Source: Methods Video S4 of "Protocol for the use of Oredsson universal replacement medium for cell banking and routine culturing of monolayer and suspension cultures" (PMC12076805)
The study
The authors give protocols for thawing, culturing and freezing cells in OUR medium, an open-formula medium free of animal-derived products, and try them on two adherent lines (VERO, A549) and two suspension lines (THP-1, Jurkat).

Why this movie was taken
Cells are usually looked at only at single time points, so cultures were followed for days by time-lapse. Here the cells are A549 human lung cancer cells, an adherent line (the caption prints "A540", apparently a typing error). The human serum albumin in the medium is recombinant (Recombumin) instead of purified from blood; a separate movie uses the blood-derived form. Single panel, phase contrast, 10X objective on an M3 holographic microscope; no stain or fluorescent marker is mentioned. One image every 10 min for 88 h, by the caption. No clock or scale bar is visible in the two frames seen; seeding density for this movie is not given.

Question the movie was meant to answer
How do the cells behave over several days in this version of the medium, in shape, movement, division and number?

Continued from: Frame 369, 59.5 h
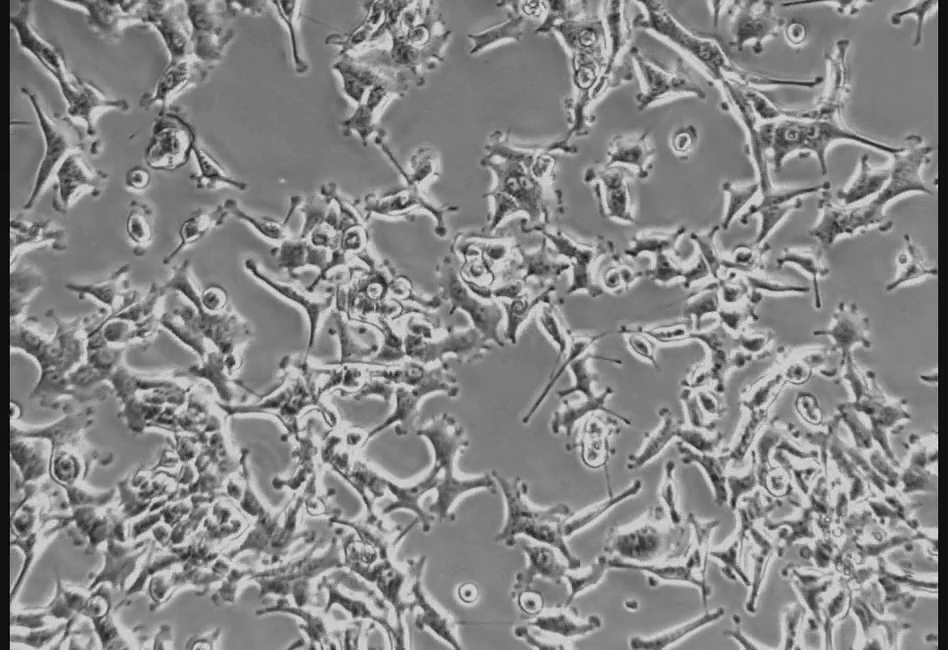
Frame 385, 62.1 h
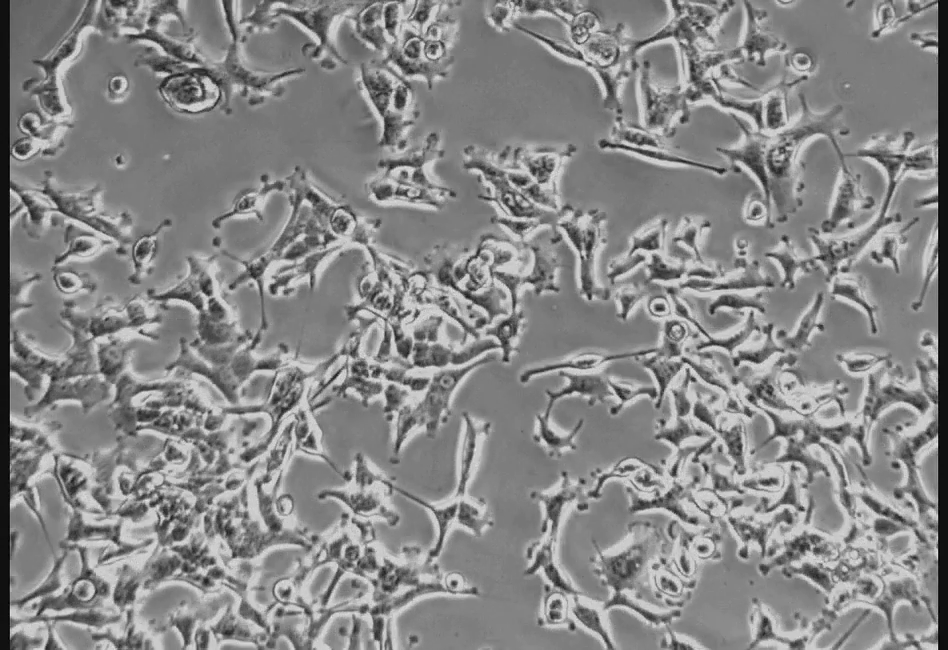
The A549 cells keep converting contacts into tension, so links form and fail within an hour or two. A spindle stretches between the dense and opposite colonies by 61.3 h, then frees its end at the dense colony by 62.1 h while holding the other. A long strap among the upper cells also parts after 60.3 h, and the arc around the dense colony's bay opens, leaving a Y-shaped cell on a fine thread. Near the large vacuolated cell at the upper group, a crawling spindle draws out a long thin tail that is lost by 62.1 h, so its rear adhesion is slow to release.

The lobed body in the gap stays bright until 61.6 h, but a flatter cell joined to the opposite colony lies there at 62.1 h. If it is the same cell, my reading of failed spreading was wrong and its rounding was reversible. Bright doublets in that colony and beside the fan-shaped cell suggest continuing division.

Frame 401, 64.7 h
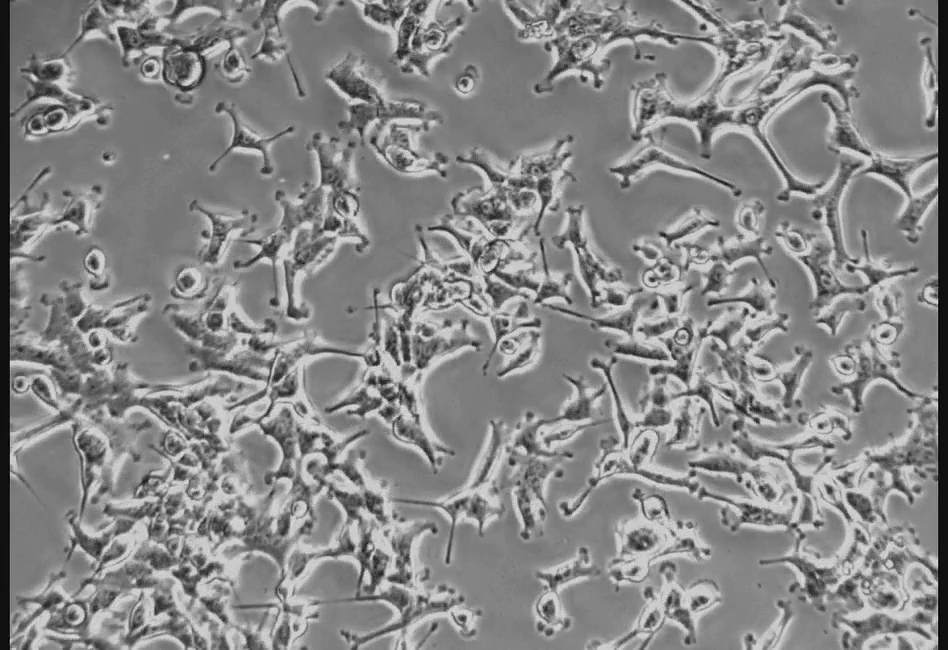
The A549 cells still trade one link for another, so crowding has not yet locked contacts in place. The spindle regains the dense colony by 62.6 h and is released again by about 63.9 h, reopening the bay. By 64.7 h a different thin process spans the gap higher up. The upper group is drawn into concave straps around bare substrate, as expected if actomyosin tension acts between a few fixed adhesions.

The fan-shaped cell loses its long-lived broad lamella: it draws into a thick, haloed body by 63.4 h and is angular and partly respread by 64.7 h, with no division seen. Reversible contraction is likelier than mitosis. The large vacuolated cell in the upper group rounds up by 62.9 h and stays round, so weakened adhesion or stress is possible.

In the opposite colony, two bright neighbours separate and stay rounded for about two hours. If they are daughters, they readhere slowly. A ringed cell nearby stays round throughout, which argues against ordinary mitosis.

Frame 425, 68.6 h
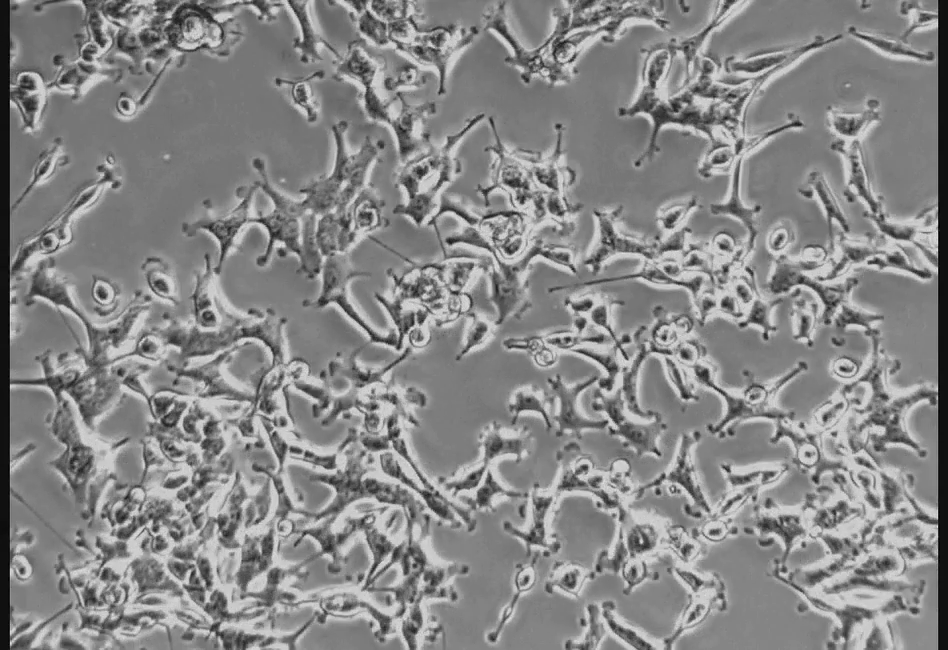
The A549 cells keep dividing while the opposite colony breaks into an open web of branched cells, so traction still offsets the packing that proliferation should bring. In the bay between colonies, an angular cell beside a small granular body at 66.0 h is round by 66.3 h and splits in two by 67.3 h, as expected for mitotic rounding followed about an hour later by cytokinesis. The granular body, probably a dying cell or fragment, stays beside the daughters; one of them is still bright at 68.6 h, next to a slender cell, so readhesion lags. Within the colony, several cells are round at 66.6 h, and two slender neighbours lie near one of those sites by 67.9 h, probably daughters respreading faster.

Elongated cells from the dense colony reach toward the opposite colony's fragments below the bay by about 67.3 h, nearly closing it from beneath. The upper group holds a long taut strap from 66.0 to 67.3 h, then shortens into a compact clump, as actomyosin contraction would produce.

The large vacuolated cell flattens and grows lobes at 65.2–66.8 h, is smooth and round again by 67.8 h, and is lobed once more at 68.6 h. Such cycling without a split argues against mitosis and favours blebbing in a stressed cell. Two isolated cells above the dense colony also stay rounded, but such cells remain a minority.

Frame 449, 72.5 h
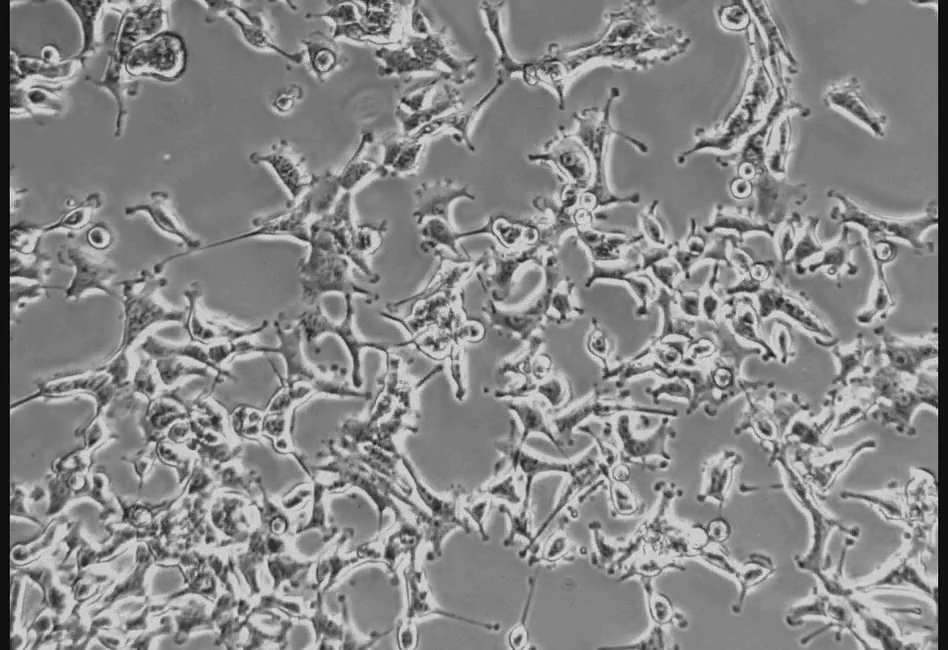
The A549 colonies are joining more broadly, although traction still opens holes inside them. By 71.2 h, elongated cells from the dense colony meet the flat cells above, enclosing a rounded patch of substrate; by 72.5 h the bay between colonies is almost ringed by cells. Proliferation and crawling probably both supply these links, with cadherins holding them. The flat group also draws a long thin process toward a spindle on the dense colony.

In the opposite colony, a spindle crossing a gap at 69.2 h is gone by 69.9 h. The gap widens, then narrows after 71.2 h as its margins advance.

Division continues: below the upper group, a round cell at 71.2 h is oval by 71.8 h and two round bodies by 72.0 h. Of the earlier bay pair, one round cell apparently still lies beside the granular body at 72.5 h, about five hours after cleavage, while the other can no longer be told apart; slow readhesion or poor health could both explain the first. A persistent granular clump in the opposite colony is probably degenerating. The large vacuolated cell keeps a lobed outline whose bulges shift for some three hours, which looks more like blebbing than respreading, and it is smoother by 72.5 h.

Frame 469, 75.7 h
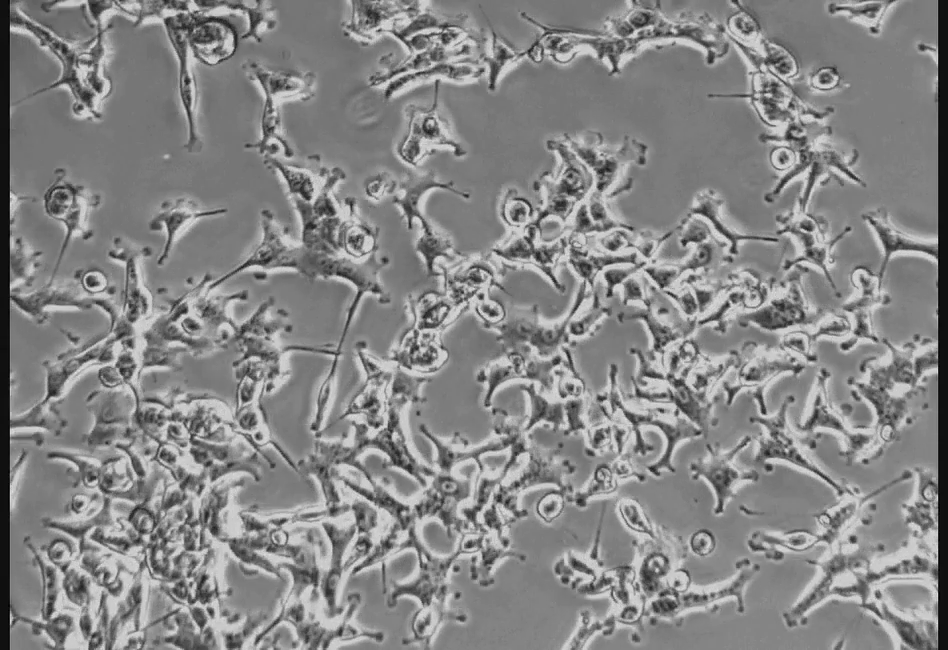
The A549 colonies now hold more firmly to each other than to outlying cells. Cells at the base of the bay broaden into a continuous bridge between the dense and opposite colonies by about 75 h, leaving a smaller bay; crawling and proliferation probably both contribute. The flat group instead loses its chain to the upper cells by 74.6 h and draws out a long process ending in a spindle near the dense colony, so it apparently trades one tension-bearing link for another. The clump below the opposite colony gains a strap at 73.0 h and loses it by 74.1 h.

A lone cell beside that clump becomes fan-like, elongated, then star-shaped without settling, as if its Rac/Rho-driven polarity keeps resetting.

The daughter pair seen at 72.5 h draws together into one bean-shaped outline by 73.1 h and is a single round body from about 73.8 to 75.7 h. Cytokinesis may have regressed, which would leave a binucleate cell, or one daughter may have slipped beneath its neighbours. A round cell near the clump persists over three hours, which argues against ordinary mitosis. The large vacuolated cell is round again, so its lobing was not lasting respreading.

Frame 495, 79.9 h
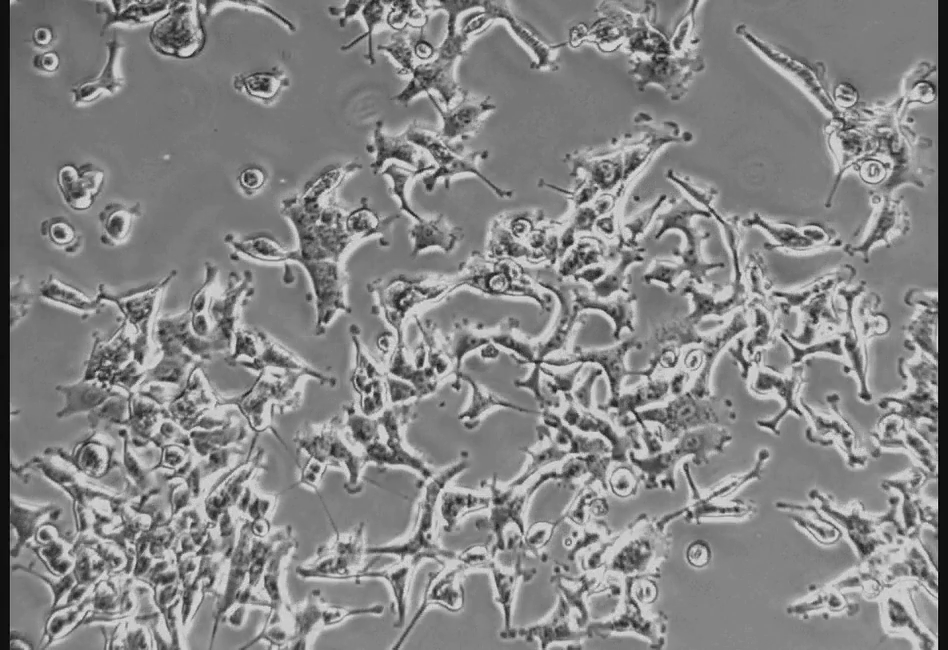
The A549 network is splitting along its weakest links while cells regroup within the fragments. The flat group's process draws out into a fine thread by 78.5 h and is gone by 79.3 h, as expected when actomyosin pull outlasts an adhesion; the group is left as a compact island. My view that the colonies held firmly to each other was premature: bare substrate now separates the dense and opposite colonies, crossed mainly by fine threads.

Inside the opposite colony, holes widen and cells line up as curved straps, probably under tension. One cell reaches into the largest hole at 78.5 h, fans out, then becomes three-armed. The lower clump meanwhile merges with this colony, and the upper cells regain a lone neighbour.

Division probably continues: an isolated round cell at 78.5 h is followed by two small round bodies. More outlying cells are rounded, including one that apparently rounds and partly respreads without dividing. The round cell beside the clump persists past seven hours, too long for ordinary mitosis.

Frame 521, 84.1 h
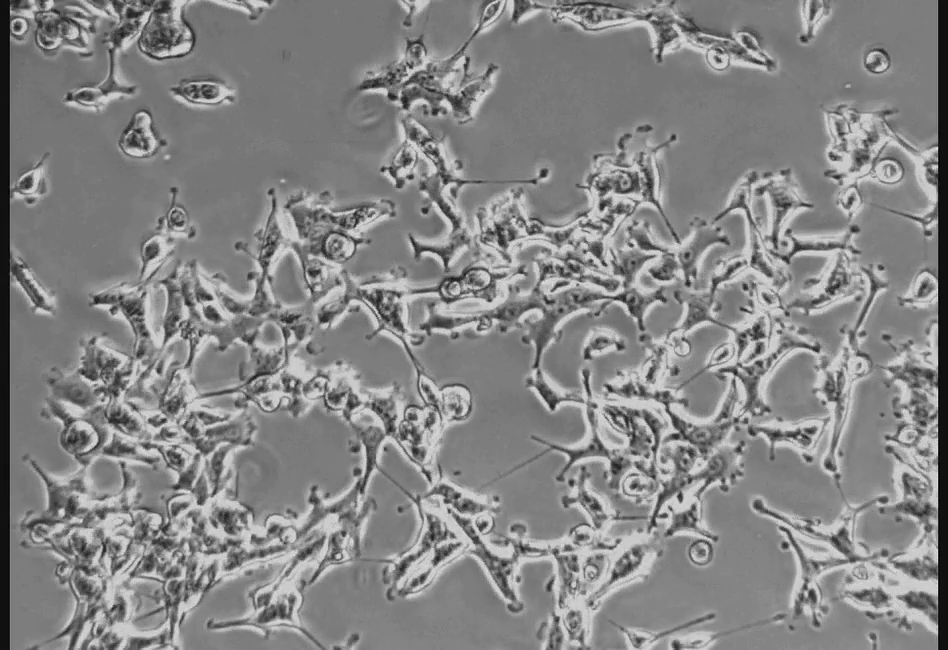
The A549 network is being re-partitioned: the split I described at 79.9 h is already reversed, while the opposite colony tears along its own internal hole. By 81.4–82.0 h, that colony's near wall links to the dense colony, and the flat island merges with both soon after. By 84.1 h they ring a rounded patch of substrate, so cells have swapped partners as crawling forms new contacts and traction probably opens old ones. Bare substrate grows meanwhile: cells cover roughly 58% of it, against 63% at 79.9 h, so compaction, loss or emigration now outweighs any gain from division. The three-armed cell becomes a spindle by 80.6 h and is absorbed into the hole's far wall. A process crossing the hole at 83.5 h has thinned to a faint thread by 84.1 h.

On the near wall, a cell looks blebbed around 82–82.7 h, then becomes a large, smooth sphere without visible division, so mitotic entry and stress both remain possible.

Several outlying round cells respread by 80.6–82 h, showing that integrin adhesion is still recoverable. The round cell below the opposite colony, now past eleven hours, apparently has not.

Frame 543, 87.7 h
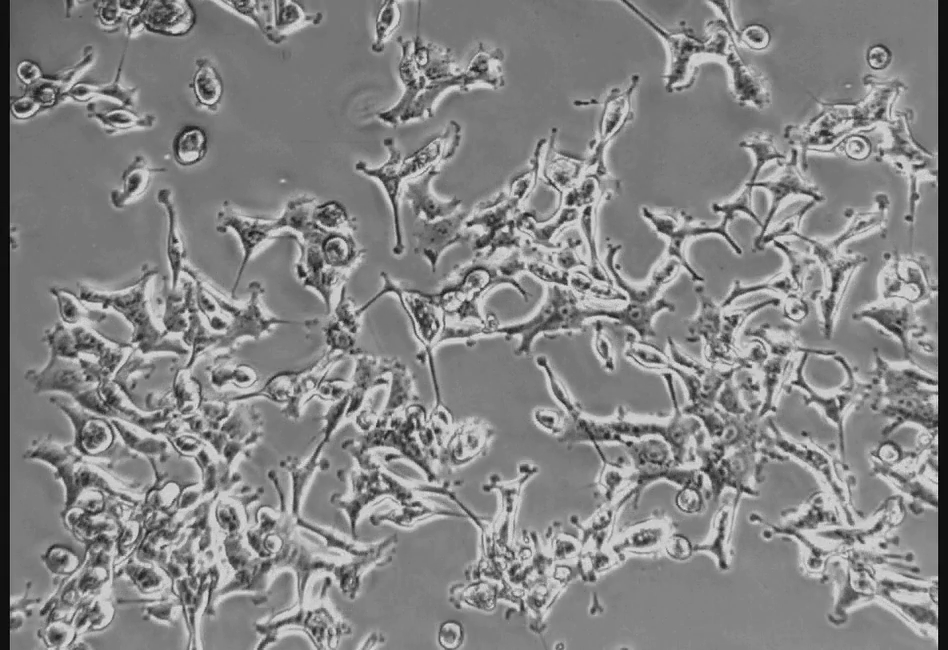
The A549 network ends the recording still rearranging. By 85.9–86.5 h the strap from the opposite colony's near wall toward the lower clump gives way. The clump compacts, opening the internal hole from below and leaving a fine thread. On the far side, a branched cell stretches to the colony at 84.8 h and lets go by 85.2 h, while another spindle lengthens down to the lower cells by 87.0 h. Probably adhesion of the leading tip and actomyosin pull decide whether each link lasts.

The large sphere on the near wall stays round until about 87 h, then looks irregular without a clear division, so reversible rounding or stress now seems likelier than mitosis. The round cell below the colony persists past fourteen hours, presumably unhealthy or loosely attached.

Over nearly 88 h, this medium has sustained adhesion, migration and division without a wave of floating cells. Growth of the covered area was not sustained, however: from about 27% at the start it peaked near 68% around 61–66 h and is now about 60%. The population still forms no sealed sheet, and neither does the companion culture with blood-derived albumin at similar coverage, so the open network need not reflect the recombinant form.

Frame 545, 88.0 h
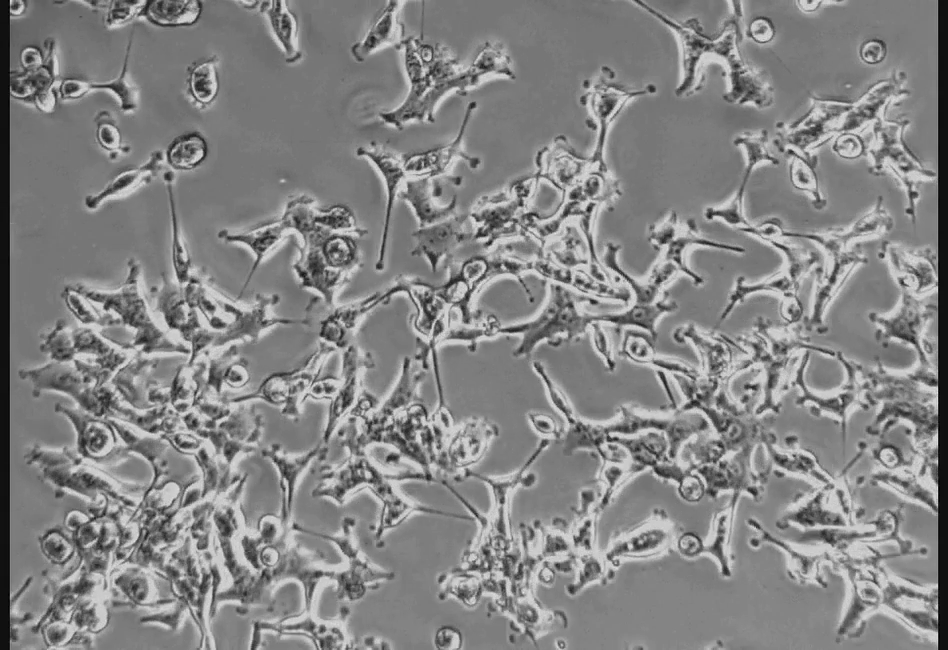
The A549 cells are still extending and releasing processes in the last 20 minutes, so even the crowded network keeps resetting its polarity. One arm of the lower clump lengthens sharply after 87.8 h, ending close to an oval cell on the opposite colony's margin. That starts to span the opening left when the strap gave way, though contact is uncertain. A compact cell above the dense colony becomes a spindle over the same ten minutes and ends beside a neighbour's tip. Another spindle, above the internal network, first fans out at its tip, then becomes two-armed. Such speed fits actin protrusion and adhesion turnover acting locally, not growth.

Tension still breaks links: among the cells beyond the opposite colony, a long strap shortens to a stouter body trailing fine threads, probably as actomyosin recoils. The former sphere remains vacuolated and undivided, and the round cell below the colony persists, so the stressed or non-mitotic readings stand.

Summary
The A549 population grows by division while cells crawl, join and pull apart, so proliferation builds an unstable network, not a sheet. At 0 h, sparse cells are already attached, some spread and polarised. By 22–27 h, coverage has risen and clusters exchange members; by 35.6 h, connected colonies form. Division is clearest at 39.6–40.4 h, when a flat cell rounds and becomes two bodies within an hour; further divisions appear at 55.0–55.6, 57.9–58.4, 66.0–67.3 and 71.2–72.0 h. The covered area climbs fastest at about 43–50 h, from 50% to 66%, holds near 67–68% until about 66 h, then falls to about 58–60% after 84 h.

From 41 h, links form and fail within hours. Polygonal windows open in the dense colony by 56.3 h and are unrecognisable by 57.4 h; colonies bridge at 75 h, split by 79.9 h and rejoin by 84.1 h. Taut straps and retracting threads suggest that actomyosin pull through integrin adhesions repeatedly overcomes cadherin contacts. At 88.0 h, cells are still extending processes across bare substrate. Persistently rounded cells remain a minority.

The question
The movie answers partly. Cells stay attached and motile for 88 h. Their shapes range from spindles to multipolar and fan-like; some switch repeatedly (three-armed to spindle by 26 h), whereas one fan-shaped front leads a migrating cell for about three hours from 17 h. Division is directly visible, for example at 39.6–40.4 and 71.2–72.0 h, although that second pair later appears as one round body. The covered area doubles in about 45 h, plateaus from about 50 h and declines after about 66 h; without nuclear counts, cell number at the end is uncertain, and migration across the field edges also affects it. No wave of detachment appears.

The companion movie with blood-derived albumin starts sparser (about 16% covered, against 27%), also doubles its covered area in about 45 h, reaches similar coverage at about 87 h and likewise stays an open network of spindles and colonies. The behaviour is therefore broadly alike, but one field each, at different densities and without a serum control, cannot show equivalence.

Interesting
1. Coverage peaks and then falls although divisions continue. Compaction into colonies, piling up, slower cycling, cell loss or emigration could explain it. The fall is measured; its cause is open. The companion culture had not yet passed its own peak for long, so it cannot say whether the fall is specific to this albumin. Segmented counts over several fields, EdU labelling, death markers and a medium change would test this.

2. Dense cells never seal; contacts keep tearing. This could reflect partly mesenchymal A549 behaviour, or too little adhesive matrix to balance contractility, even though the published medium includes fibronectin, vitronectin, laminin and collagen (PMC10912720, PMC10313884). The companion culture shares the trait, so the albumin source is an unlikely cause. Compare E-cadherin and vimentin staining, higher fibronectin or vitronectin doses, mild myosin inhibition and a serum control.

3. Rounding is not always mitosis, and division may not always hold. One cell stays round from about 17 to 38 h and then apparently elongates; a large vacuolated cell near the upper group switches between round and lobed for about 50 h without a clear division; another stays round past fourteen hours. The daughters of 72.0 h share one outline by 73.1 h and look like a single cell by 73.8 h, which could be failed cytokinesis or overlap. Stress, mitotic failure or weak readhesion could contribute; identities in crowds limit confidence. Histone and cell-cycle reporters with a membrane marker and annexin V could separate these.

